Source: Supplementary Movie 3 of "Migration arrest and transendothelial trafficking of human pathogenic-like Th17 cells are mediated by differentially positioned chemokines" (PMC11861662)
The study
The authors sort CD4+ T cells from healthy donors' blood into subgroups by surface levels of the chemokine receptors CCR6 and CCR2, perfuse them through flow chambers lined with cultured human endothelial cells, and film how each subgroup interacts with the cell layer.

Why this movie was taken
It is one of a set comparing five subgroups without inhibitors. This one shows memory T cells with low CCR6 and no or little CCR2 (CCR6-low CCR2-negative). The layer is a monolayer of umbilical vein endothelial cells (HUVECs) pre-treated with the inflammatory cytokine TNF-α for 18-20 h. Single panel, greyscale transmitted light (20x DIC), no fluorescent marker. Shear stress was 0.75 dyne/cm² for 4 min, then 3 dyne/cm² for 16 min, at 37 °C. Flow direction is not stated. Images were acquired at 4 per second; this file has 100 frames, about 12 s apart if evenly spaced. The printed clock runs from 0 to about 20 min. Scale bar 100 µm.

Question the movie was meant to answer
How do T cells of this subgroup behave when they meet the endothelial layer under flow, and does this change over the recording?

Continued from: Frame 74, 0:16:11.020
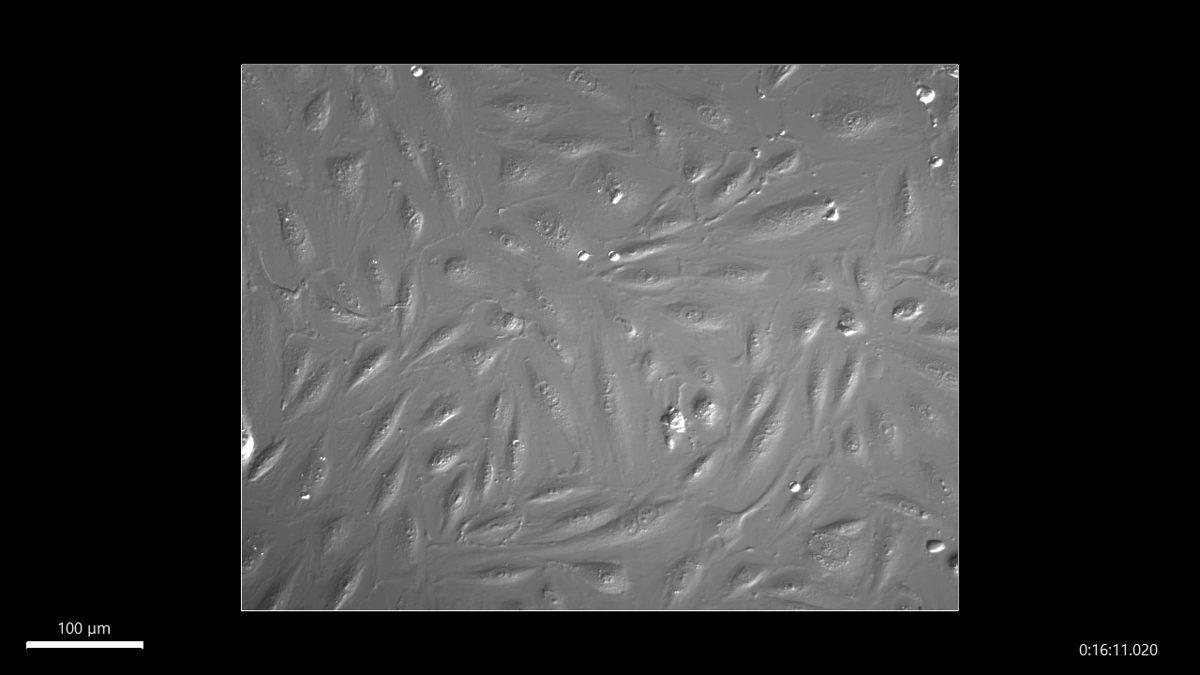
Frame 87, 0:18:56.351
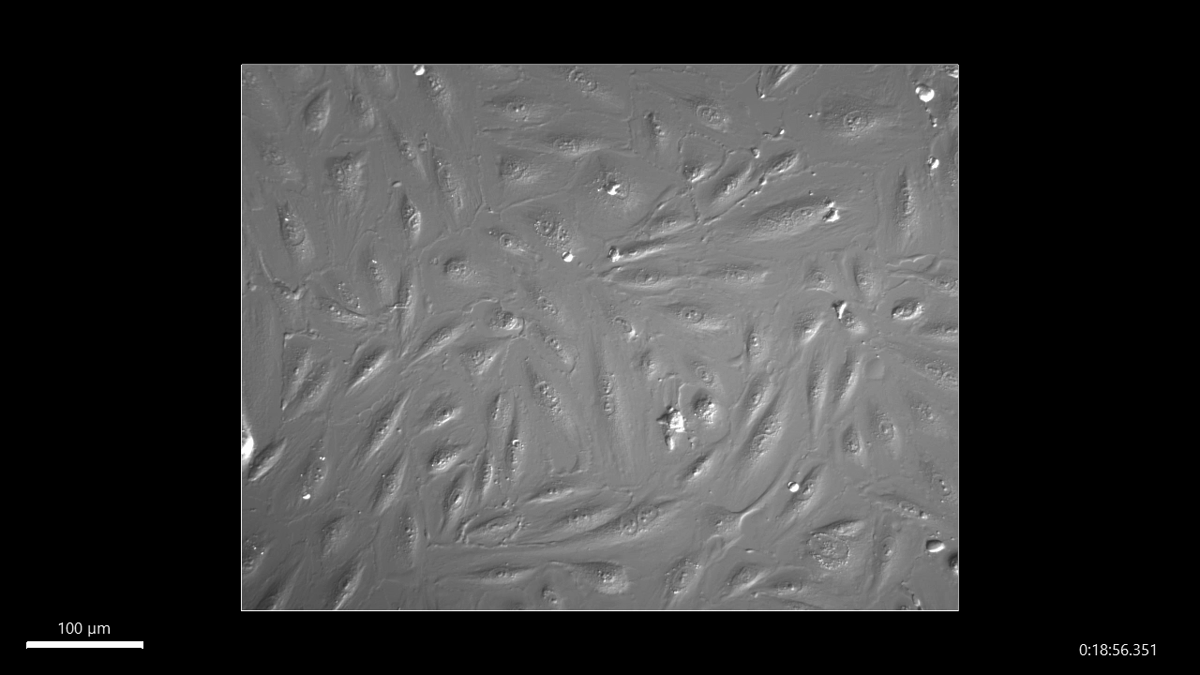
The adherent T cells are still holding at high shear while actively reshaping, and the one suspected of entering the endothelium is plainly visible on it again. The wedge-shaped T cell moved about 15 µm, mainly across the presumed flow, away from the thick part of the HUVEC. From about 17:45 it re-emerged as a bright, elongated body and then became forked. Its earlier dark, blended look was therefore more likely flattening or overlap than entry, and the cross-flow path strengthens the case for actin-driven crawling.

The angular T cell moved about 7 µm, mostly across the flow, while changing outline over a HUVEC's granular centre. The T cell beside the large elongated HUVEC's tip remains spread and lobed without moving. The downstream former pair member crept about 13 µm with the flow at roughly 5 µm/min, a thin process trailing from its upstream side for much of the time, so drag on yielding bonds remains likely. Its upstream partner, nearly round until 18:33, has looked irregular and less refractile since 18:45 without having moved, possibly beginning to spread.

None of the followed T cells has been lost, and neither passing T cells nor clear transmigration is evident.

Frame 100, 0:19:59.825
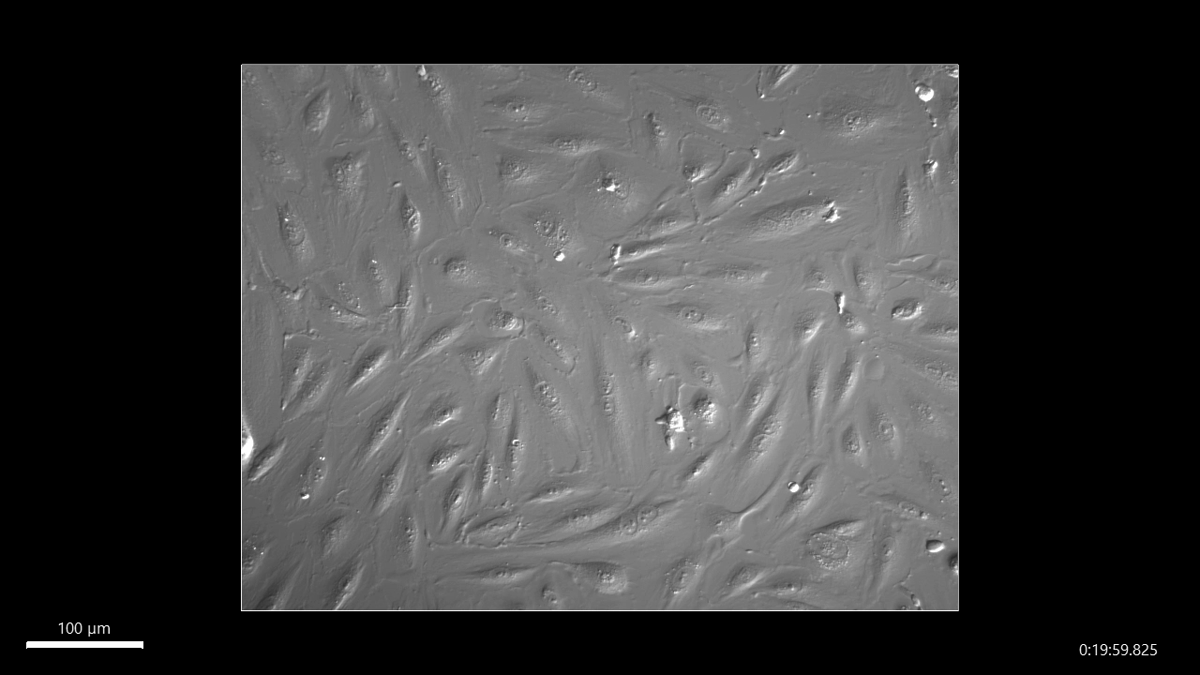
The surviving T cells end the recording still gripping the endothelium at 3 dyne/cm², and reshaping has spread to about six of the eight. The upstream former pair member, suspected of spreading 1 min ago, has kept an elongated body across the presumed flow since 19:19 while staying within about 2–3 µm. Its lasting change of shape makes active polarisation, probably through integrin-linked actin remodelling, much likelier.

The wedge-shaped T cell has lost its fork, narrowed and moved about 5–7 µm across the flow, supporting crawling. The angular T cell shifted only 3–4 µm. The T cell beside the large HUVEC's tip stays spread with several short lobes. The one near the upstream edge has flattened in part, with dark lobes reaching along a HUVEC border, and another, cut by the field's edge, has faded and sent a low lobe over a neighbouring HUVEC. Either could be preparing to enter, but part of each still lies visibly on the layer.

The downstream former pair member crept another 7 µm with the flow, and one low T cell remains fixed and round. Clear transmigration is not evident: in this field, durable adhesion led to slow slipping, spreading or probable crawling within 20 min.

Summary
T cells carried over TNF-α-inflamed endothelium are held only when their bonds form and strengthen faster than flow breaks them. From other work, selectins and VCAM-1 support rolling, and chemokine-activated integrins support arrest; none is visible here. T cells appeared by about 27 s. At low shear most passed or touched briefly, some probably rolled or slipped, and few arrested. Many looked round at 2:00, but a probable lull in flow explains that, since most were gone by 2:13. One T cell, held among converging HUVECs from 0:40, put out a lobe by 1:20 and moved about 18 µm against and across the presumed flow by 4:36, so it probably crawled already at low shear. A touching pair formed by 2:38 and held.

The shear step, just after 3:57, removed weakly bound cells, leaving about nine at 4:36 and about eight from 7:30, with none of these lost afterwards. No new capture was seen, but T cells almost stopped passing after the step. The survivors slowly diverged: the angular cell crawled upstream and later across the flow, the converging-HUVEC cell turned compact and then reshaped again, and the pair separated by 13:17. By 20:00 about six of eight were irregular or elongated, without clear transmigration.

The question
The movie answers this partly. Low CCR6 with little or no CCR2 still permits capture, firm adhesion and probable crawling, but for a minority: most cells seen at low shear did not stay (1:06–3:57). Behaviour changes clearly over the recording. Brief contacts and slipping dominate first, the shear step selects strong binders (3:57–4:36), and the survivors slip, reshape or crawl (7:30–20:00). Later capture was hardly tested, because few cells arrived. No clear transmigration was seen, although flattened cells over HUVECs are hard to judge without a marker. In the companion movie of CCR6-high CCR2+ cells, about 26 bright T cells remained after the step and about 11 at the end, with low, flattened bodies appearing, so the subgroups probably differ in retention and entry. In a related study of CD8α+ T cells, CCR6 mainly supported arrest and CCR2 transmigration (PMC5869018). One field per subgroup cannot prove this, and frames about 12 s apart cannot reliably separate rolling from replacement.

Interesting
1. Reshaping followed no common clock. The converging-HUVEC cell changed shape within about 40 s of being first seen, rounded up, and reshaped again at about 5:54 and 12:00; others waited until about 13:00, 15:44 or 18:45. Local chemokine or integrin signals, or differences between the T cells, could set the delay. The timing is fairly certain, its cause unknown. Test by imaging F-actin and calcium at constant low or high shear, with Gαi or integrin blockade.

2. Two T cells moved against the presumed flow first and across it later. On TNF-treated HUVECs, other CD4+ T cells also crawl upstream before turning random, and LFA-1 blockade sends them downstream (PMC6527389). Active crawling is likely; a switch in guidance rests on two cells. Test with known flow direction, flow reversal and selective LFA-1 or VLA-4 blockade.

3. The first member of the touching pair slid about 45 µm downstream between 4:36 and 20:00, often trailing a thin process, while the later arrival stayed within about 5 µm and finally elongated. The first cell may have caught the second, or the HUVEC's end may present more ligand there, yet only one kept its grip. The different fates are clear; the reasons are not. Test by mapping positions against VE-cadherin, ICAM-1 and VCAM-1, labelling membrane tethers, and blocking L-selectin or PSGL-1.

